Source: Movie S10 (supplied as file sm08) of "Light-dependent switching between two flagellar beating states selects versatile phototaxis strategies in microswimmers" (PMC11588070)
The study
The authors ask how this single-celled swimmer, pulled by a flagellum at its front, selects between swimming toward weak light and away from strong light. They combine modelling, cell tracking and high-speed imaging of the flagellum.

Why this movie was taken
It is one of a set in which a cell is held in place by micropipette aspiration while the light is changed. Bright-field imaging, one panel, no fluorescent marker; the red colour is the observing light, which does not itself cause responses. Cells for low-light tests were kept in the dark for 24 h. An LED gives the stimulus (darkness about 0 lx, low light about 50 lx). Sampled at 200 fps, replayed 10× slower; printed clock 0.000 to 5.000 s; printed scale bar 20 µm.

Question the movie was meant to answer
What does the flagellar beat do before and after the change from darkness to low light, and if it changes, when?

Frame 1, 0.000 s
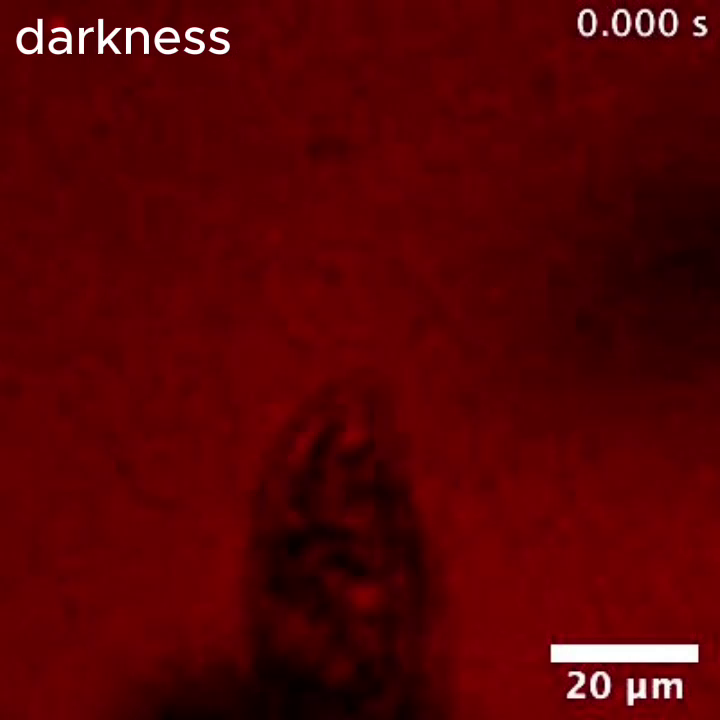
This *Euglena gracilis* cell swims with one long flagellum that emerges from a pocket at its front end. In free cells, other work shows the flagellum sweeping back alongside the body in a looping, "spinning lasso" beat at tens of cycles per second, pulling the cell forward while it rolls. At the flagellar base, a swelling holds photoactivated adenylyl cyclases, flavoproteins that make cAMP in blue light, and the nearby carotenoid eyespot shades this sensor once per roll. Changes in the sensed light are thought to alter the beat and so steer the cell. Holding the cell should largely remove the light changes caused by rolling, so the LED step tests how the beat itself responds to a rise from darkness to about 50 lx, the range that should favour swimming toward light.

The cell is now in darkness after a day of dark adaptation. Its tapered anterior end points into open medium, its body is packed with granular contents, probably chloroplasts and paramylon, and its rear runs out of view, presumably into the pipette. Faint dark arcs beside and ahead of the tip may be stretches of flagellum, but I cannot trace it from base to end. One frame cannot show whether it is beating; successive frames must establish that dark baseline.

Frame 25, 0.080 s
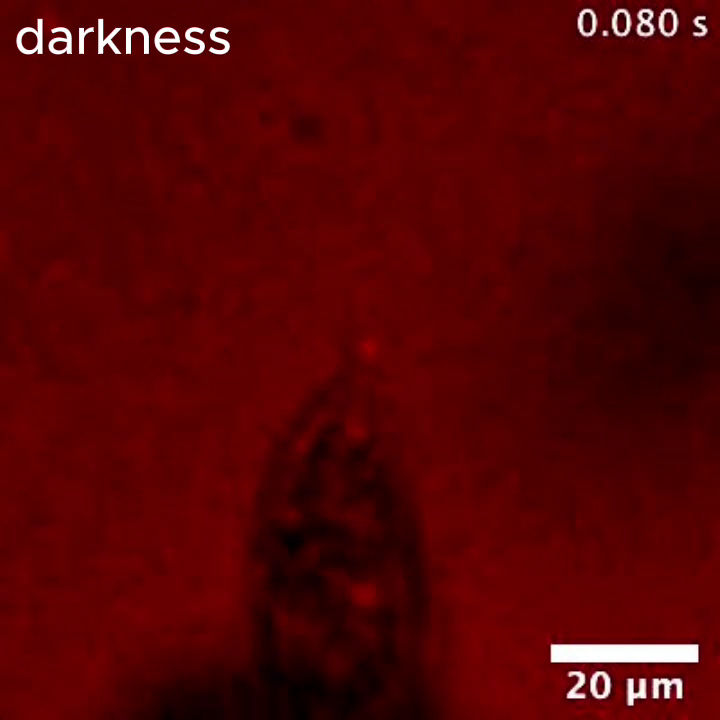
The cell is probably already beating its flagellum in darkness. Its body and internal granules hold almost still, while a small bright feature just ahead of the anterior tip is absent at first, appears by 0.030 s, shifts and fades, then is distinct again at 0.080 s beside a thin dark process. Such fast change at the front of a restrained cell fits a proximal stretch of flagellum bending through focus, driven by dynein motors sliding its axonemal microtubules. The two clear appearances, about 40-50 ms apart, would suit a beat of tens of cycles per second, but the flagellum cannot be traced and these samples cannot give a frequency or waveform.

The dark mark farther ahead persists and shifts by a few micrometres, so it is more likely a suspended particle, perhaps stirred by the beat, than the flagellar stretch I suggested earlier. Since light has not changed, this motion belongs to the dark baseline.

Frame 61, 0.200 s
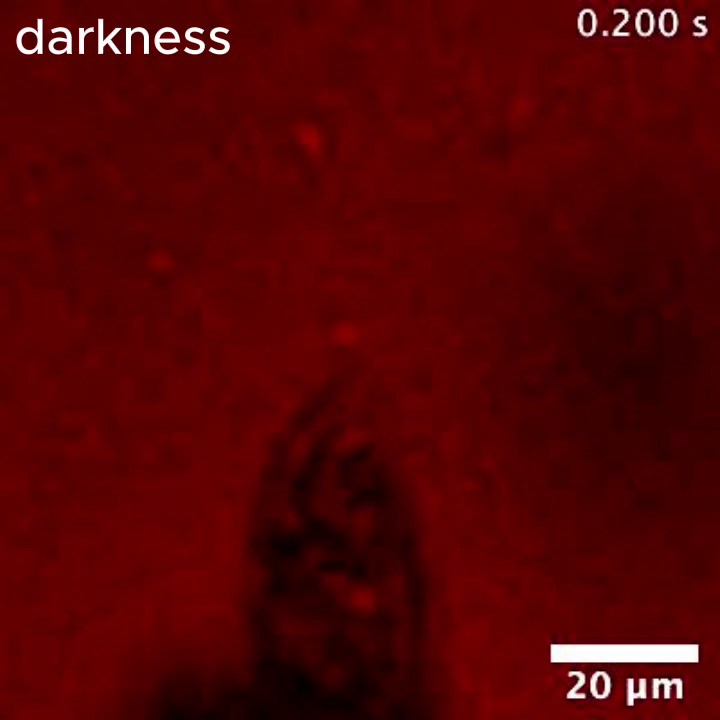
The cell keeps beating in darkness, and the evidence for this is a little stronger. The bright spot just ahead of its anterior tip returns at 0.120 s, faintly at 0.160 s and clearly at 0.200 s, and is weak or missing in the samples between. A flagellar stretch bending through the focal plane about every 40 ms would do this, giving roughly 25 beats per second, plausible for *Euglena*. That is only a guess: samples 20 ms apart could alias a faster beat, and the spot's position shifts between appearances.

The mark farther ahead turns from dark to bright between 0.120 and 0.160 s while staying in nearly the same place, as a suspended particle does when it drifts through focus. Other specks appear nearby, perhaps carried by flagellar flow. The body outline and granules barely move, so the cell is neither rolling nor visibly changing shape, and the light sensor should keep a steady orientation before the light step.

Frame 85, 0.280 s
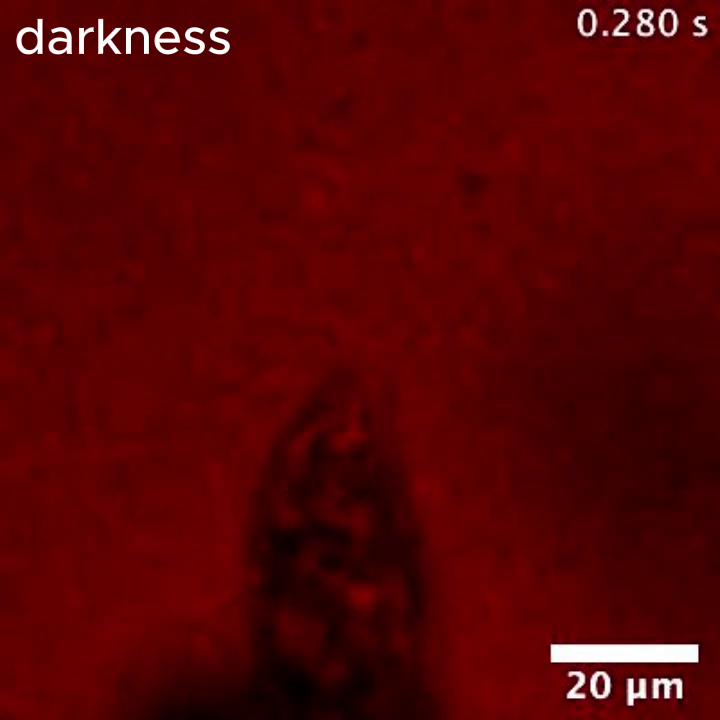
The held cell is probably still beating in darkness, and the best sign of it is now the water ahead of it. A suspended particle ahead and to one side of its anterior tip moves about 6 µm toward the cell between 0.200 and 0.280 s, roughly 70 µm/s, and the bright particle more directly ahead also drifts toward the tip before fading. A free cell pulled by its front flagellum pushes water backward to move forward; with its body restrained, the same dynein-driven beat should pump water toward the cell instead. Background flow could contribute, since these tracks are few.

The bright spot at the tip flashes at 0.200, 0.230 and 0.260 s and is gone at 0.280 s. Flashes 30-40 ms apart still suit a beat of roughly 25-30 per second, since a bend can cross focus slightly earlier or later in each cycle, so one missed flash does not overturn my earlier guess of 25. Some spots may yet be passing particles. The body outline stays fixed, so the cell shows no clear roll.

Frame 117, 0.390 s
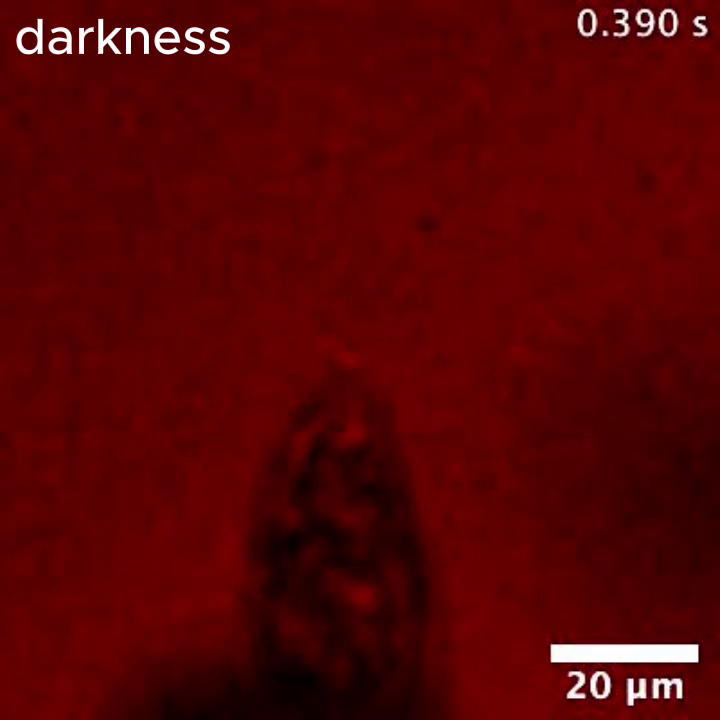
The held cell keeps driving water toward itself in darkness, and the unevenness of that flow strengthens the case for an active flagellum. The particle ahead and to one side of the anterior tip travels about 8 µm closer between 0.280 and 0.390 s, still averaging roughly 70 µm/s. It advances in unequal steps, with slight sideways or backward shifts around 0.330 and 0.370 s. At this scale inertia is negligible, so a particle follows the local flow almost instantly; a cyclic flagellar stroke would probably give net inflow with such wobble. Steady background flow alone would not, though small shifts could also be tracking error.

At the tip, the bright spot shows at 0.300 and 0.330 s, is absent at 0.320 and 0.350 s, and returns by 0.390 s, consistent with a proximal flagellar stretch repeatedly crossing focus. The frequency remains unresolved. With body and light unchanged, this extends the dark baseline without a clear change in behaviour.

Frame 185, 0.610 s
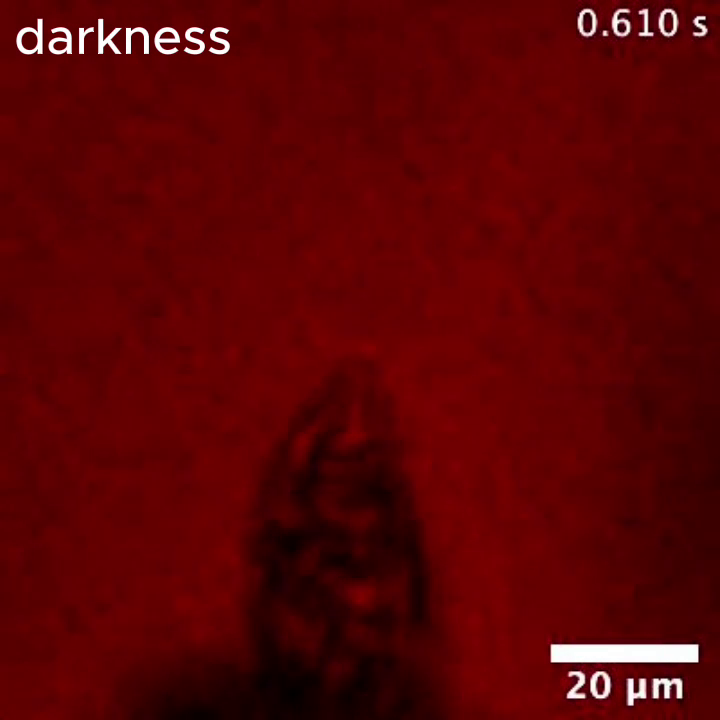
The held cell keeps beating in darkness, and the evidence now comes from the tip itself more than from the flow. The water just ahead of its anterior tip, out to about 18 µm, has flickered about 25 times a second so far, while water far to either side shows no such rhythm. Passing particles would not keep time, so a flagellum crossing focus once per beat is the likely source, even though the spot at the tip is distinct at 0.420 s and only faint in some later samples.

The flow is less purely the cell's own. Two bright particles in front of the tip move almost in parallel between 0.460 and 0.500 s. Each travels about 7 µm, mostly toward the cell's level and partly to one side, at roughly 180 µm/s, faster than the earlier track. A front flagellum pulling water toward a restrained body could drive this, but the shared sideways component also fits background flow. A broad blurred shadow beside the cell withdraws to that same side at a broadly similar sideways speed, perhaps another *Euglena* swimming out of focus or an object carried along. The body holds its position and outline, and no change in beat can be identified before the light step.

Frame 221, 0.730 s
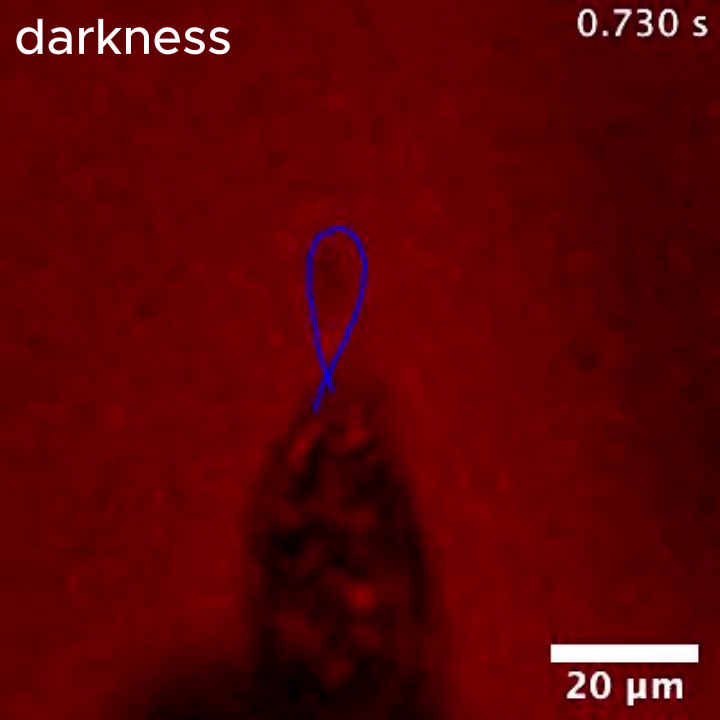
The cell throws its flagellum into a closed loop ahead of its body in darkness, which is the first direct view of the beat shape. The authors' drawn traces at 0.690 and 0.730 s begin at the anterior end, reach about 25 µm forward and cross themselves near the tip, resembling the "spinning lasso". Over those 40 ms the loop narrows from about 9 to 8 µm, and its crossing point moves closer to the cell. Dynein-driven bends travelling along the axoneme would reshape it this way, although a 2D trace hides depth and a crossing need not be contact.

The missing trace at 0.710 s probably reflects which moments were traced, not a pause, and two similar shapes cannot set the frequency. Some specks I read as particles directly ahead of the tip lie within this loop's reach, so they may have been flagellum crossing focus, which weakens my flow estimates. The body holds still, and light has not changed.

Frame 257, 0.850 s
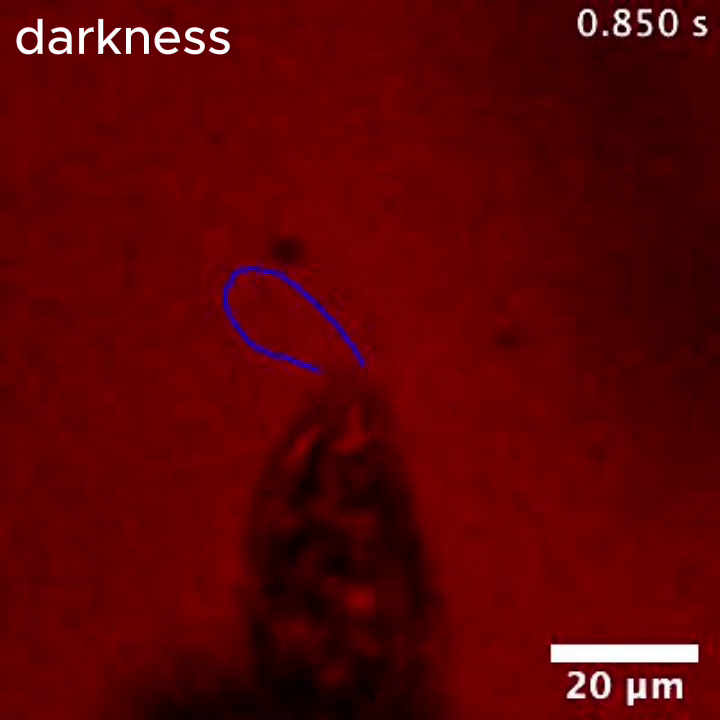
The held cell begins to change the form of its beat while the label still reads darkness: the flagellar loop it threw straight ahead starts to fold down to one side. Traces at 0.740 and 0.780 s still point ahead, like that at 0.730 s but with their ends no longer crossing. By 0.850 s the loop is tilted roughly 45° from the body axis. At about 25 beats per second these traces lie roughly whole beats apart, so they should catch similar phases; the tilt is therefore more likely a change of beat form than one beat swinging its loop around, though the untraced moments leave some doubt. Altered dynein activity along the axoneme could fold the loop. Other work reports that the flagellum's extension from the body changes with light signals (PMC8075587), but no light change has been marked here. The traced length falls from about 54 to 46 µm, too fast for real shortening, so part probably points out of focus or was not traced.

A dark particle beside the loop and another off the opposite flank both drift toward the side the loop leans, the second at roughly 100 µm/s. The beat could drag water sideways, though background flow remains possible. The body granules hold their pattern, so body roll does not explain the tilt.

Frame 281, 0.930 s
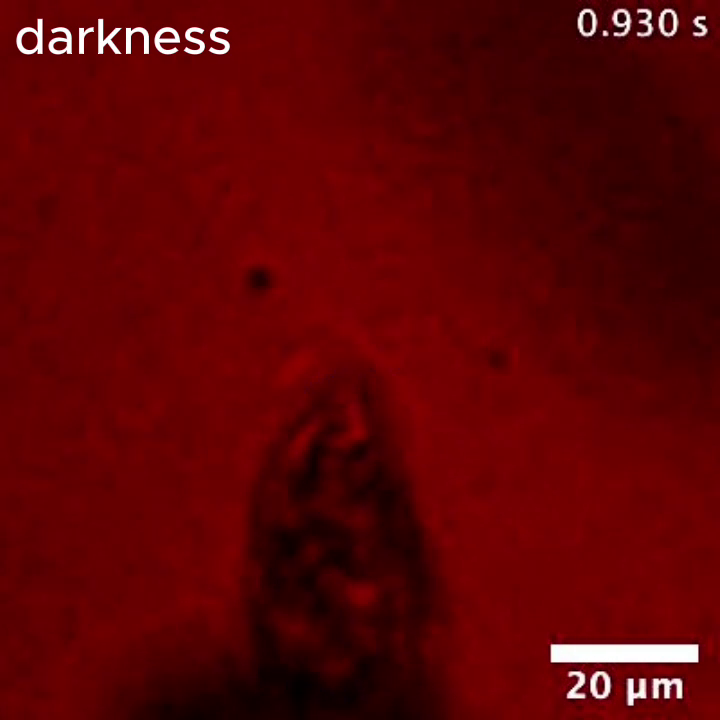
The cell completes a change of beat in darkness, from a loop thrown ahead to a low beat carried across its anterior tip. The traced loop, tilted about 45° at 0.850 s, points almost square to the body axis by 0.920 s, and the middle of the trace, about 15 µm ahead of the tip at 0.850 s, lies only about 7 µm ahead. At 0.890 s a trailing stretch crosses in front of the tip and ends as a small hook beside the opposite flank; by 0.920 s the hook is wider. The traced length recovers to 56-66 µm, supporting the idea that part was hidden or untraced at 0.850 s.

This looks like a switch between two beat forms. In companion recordings from the same study, held cells show this low, two-sided form in medium or low light and throw the loop forward in strong light or after some time in darkness. The label here still reads darkness, and the frames do not record the stimulus lamp, so the cause is unknown; a spontaneous switch is possible.

The nearer particle moves about 5.5 µm rearward and toward the loop side, roughly 70 µm/s, as the beat could drive. A broad shadow advancing from the other side may be a moving object disturbing the water. The body stays still.

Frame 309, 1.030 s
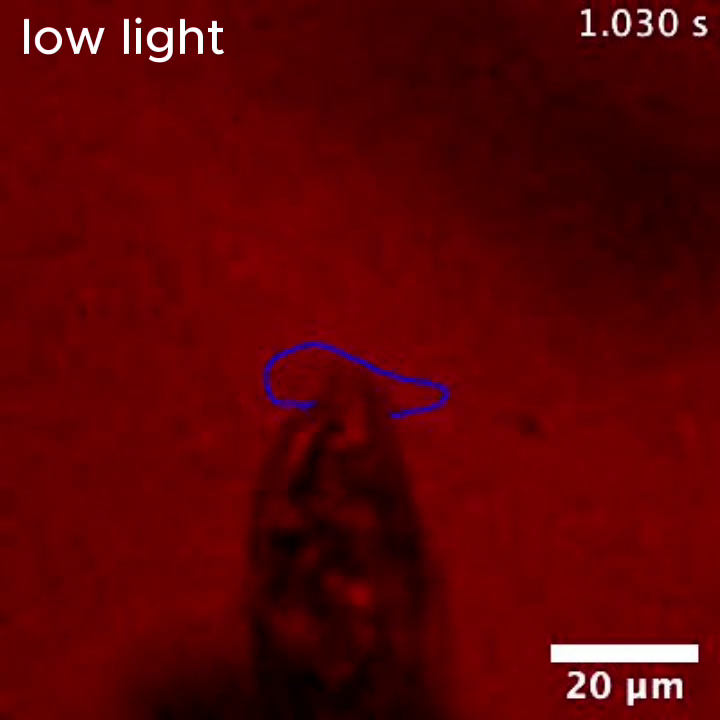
The cell's label changes from darkness to about 50 lx at 1.000 s, and the flagellum keeps the low, two-sided form it had already taken up. It still makes a sideways loop and crosses ahead of the anterior tip to a curled free end beside the opposite flank. That end curls rearward at 0.950 s, forward into an almost complete loop at 0.980 s, and rearward again at 1.020 and 1.030 s, so shapes just after the label resemble those just before it. Such reversals fit dynein-driven bends reaching the free end, or a helical beat seen in projection.

The lamp leaves no mark in these frames. In two companion recordings where its light shows, it starts to change about 0.1 s before the label and takes a few tenths of a second to settle, so the true onset here is uncertain by about that much. Thirty milliseconds spans about one beat, and cAMP made by the photoactivated cyclases may need longer to act on the axoneme, so an immediate response is not expected.

A particle off the opposite flank moves about 9 µm rearward over 100 ms, spanning the step, consistent with continued pumping. It ends slightly farther from the cell, which weakens my idea that the beat drags water toward the loop side.

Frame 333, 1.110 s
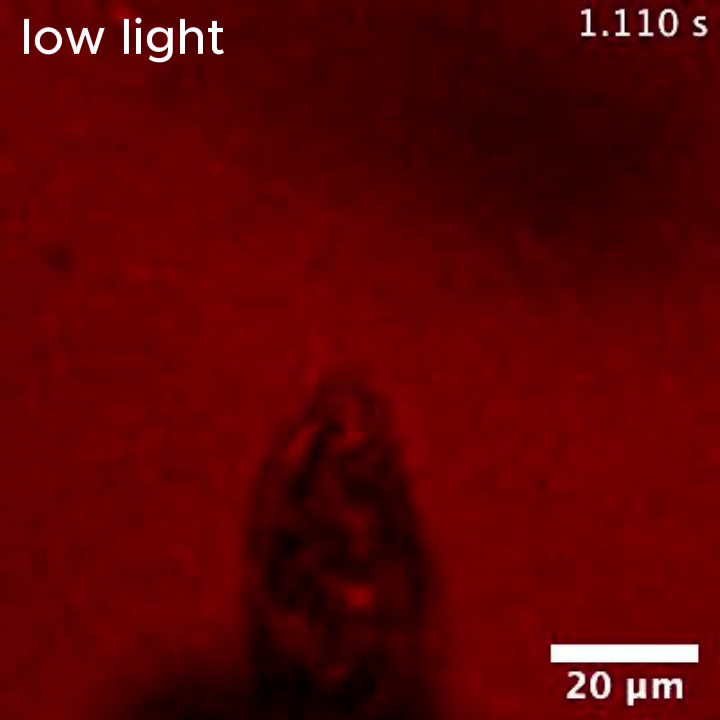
The cell keeps its sideways, cross-over beat through the first 110 ms of labelled low light, with no further switch in pattern. The flagellum still bends to one side, passes ahead of the anterior tip and ends beside the opposite flank. That outer end, an open hook at 1.030 s, curls into a loop about 7 µm across by 1.050 s, and by 1.090 s the loop is flatter and longer. Bends travelling outward probably gather there. The sideways span is about 19 µm at 1.050 s, 25 µm at 1.060 s and 29 µm at 1.100 s, as bends sweeping along the axoneme within one beat would give, though the shorter trace at 1.050 s may simply miss part of the flagellum.

The outer end had already curled into an almost complete loop at 0.980 s, before the label changed, so its closing is not a light response. Any cAMP signal may still be building or too weak to alter the shape.

The particle off that flank drifts about 8 µm rearward over 80 ms, consistent with continued pumping, but the broad shadow is also moving and may disturb the water.

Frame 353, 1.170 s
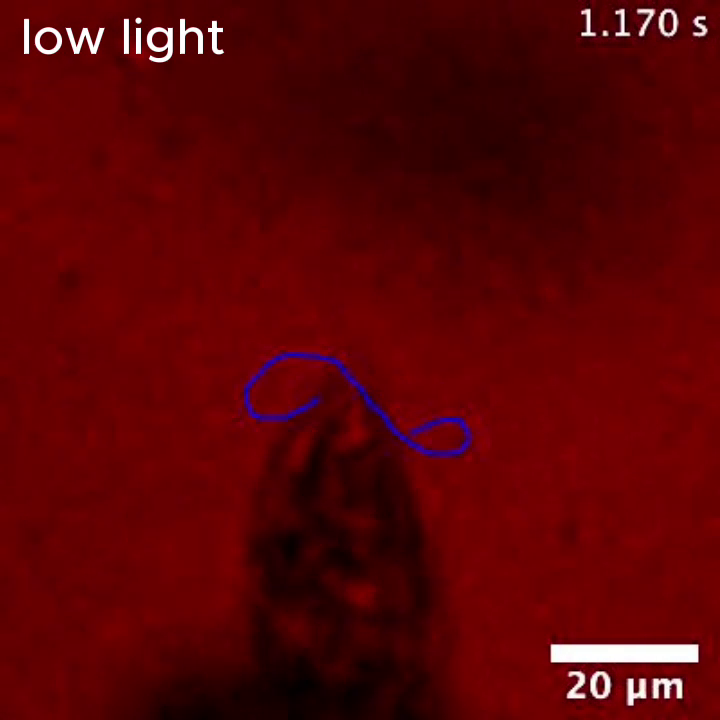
The cell keeps the same two-sided beat 170 ms into low light, so its flagellum still shows no clear switch in pattern. In both new traces it loops to one side near its base, crosses ahead of the anterior tip and curls beside the opposite flank. The basal loop deepens from about 6 to 9 µm between 1.130 and 1.170 s, while the outer curl goes from an open hook to an almost closed loop, as bends travelling out along the axoneme would do. Similar forms about 40 ms apart could mean sampling near the same phase of a roughly 25-per-second beat, or a bend pattern that stays in place; the untraced moments cannot separate these.

The particle off that flank moves about 7 µm rearward and outward in 60 ms, near its earlier speed, and one on the other side also moves rearward. That fits unchanged pumping. Any cAMP signal has yet to alter the beat visibly, although the moving shadow, probably a swimmer out of focus, may add flow.

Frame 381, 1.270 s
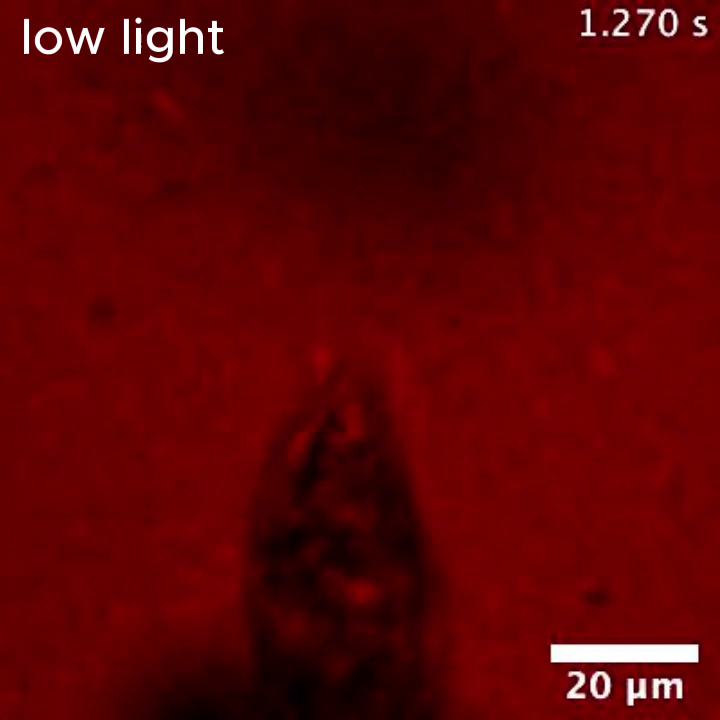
The cell keeps its two-sided beat 250 ms into low light, so its flagellum shows no further switch in pattern. In every new trace from 1.180 to 1.250 s the flagellum bends to one side, passes ahead of the anterior tip and curls beside the opposite flank. Its sideways span widens from about 19 to 26 µm between 1.200 and 1.210 s and again from 22 to 29 µm between 1.240 and 1.250 s. The same widening returning after 40 ms suits dynein-driven bends sweeping along the axoneme at about 25 beats per second, although narrow traces may miss parts out of focus. Any cAMP signal remains without a visible effect.

Particles on both sides of the cell move rearward at about 60-120 µm/s, as continued pumping would produce. They also share a drift away from the loop side, opposite to the crossing shadow. This suggests that the shadow swims under its own power, but leaves the drift itself open to asymmetric pumping or background flow.

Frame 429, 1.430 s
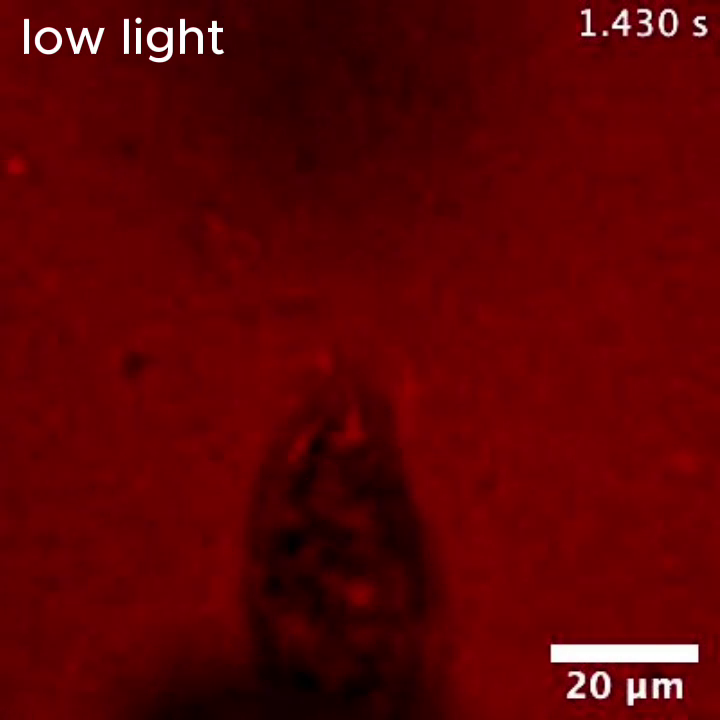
The cell still keeps its two-sided beat at 430 ms into low light, with no change of form. In every new trace from 1.290 to 1.410 s the flagellum bends to one side, crosses ahead of the anterior tip and curls beside the opposite flank. The outer curl is nearly closed in most of them but opens into a hook at 1.330 s, when the span drops to about 24 µm from 29 µm only 10 ms before. The waveform therefore still varies within each beat, as travelling bends would make it, and gives no sign that light has steadied it.

The traced moments also show the rhythm: they fall in groups about 40 ms apart, at 1.290, 1.320-1.330, 1.360-1.370 and 1.400-1.410 s, probably because the flagellum can be followed best at one part of each cycle. That supports a beat of about 25-27 per second.

Particles on both flanks still move rearward at roughly 50-110 µm/s, consistent with continued pumping, but their shared sideways drift also persists, so background flow remains possible.

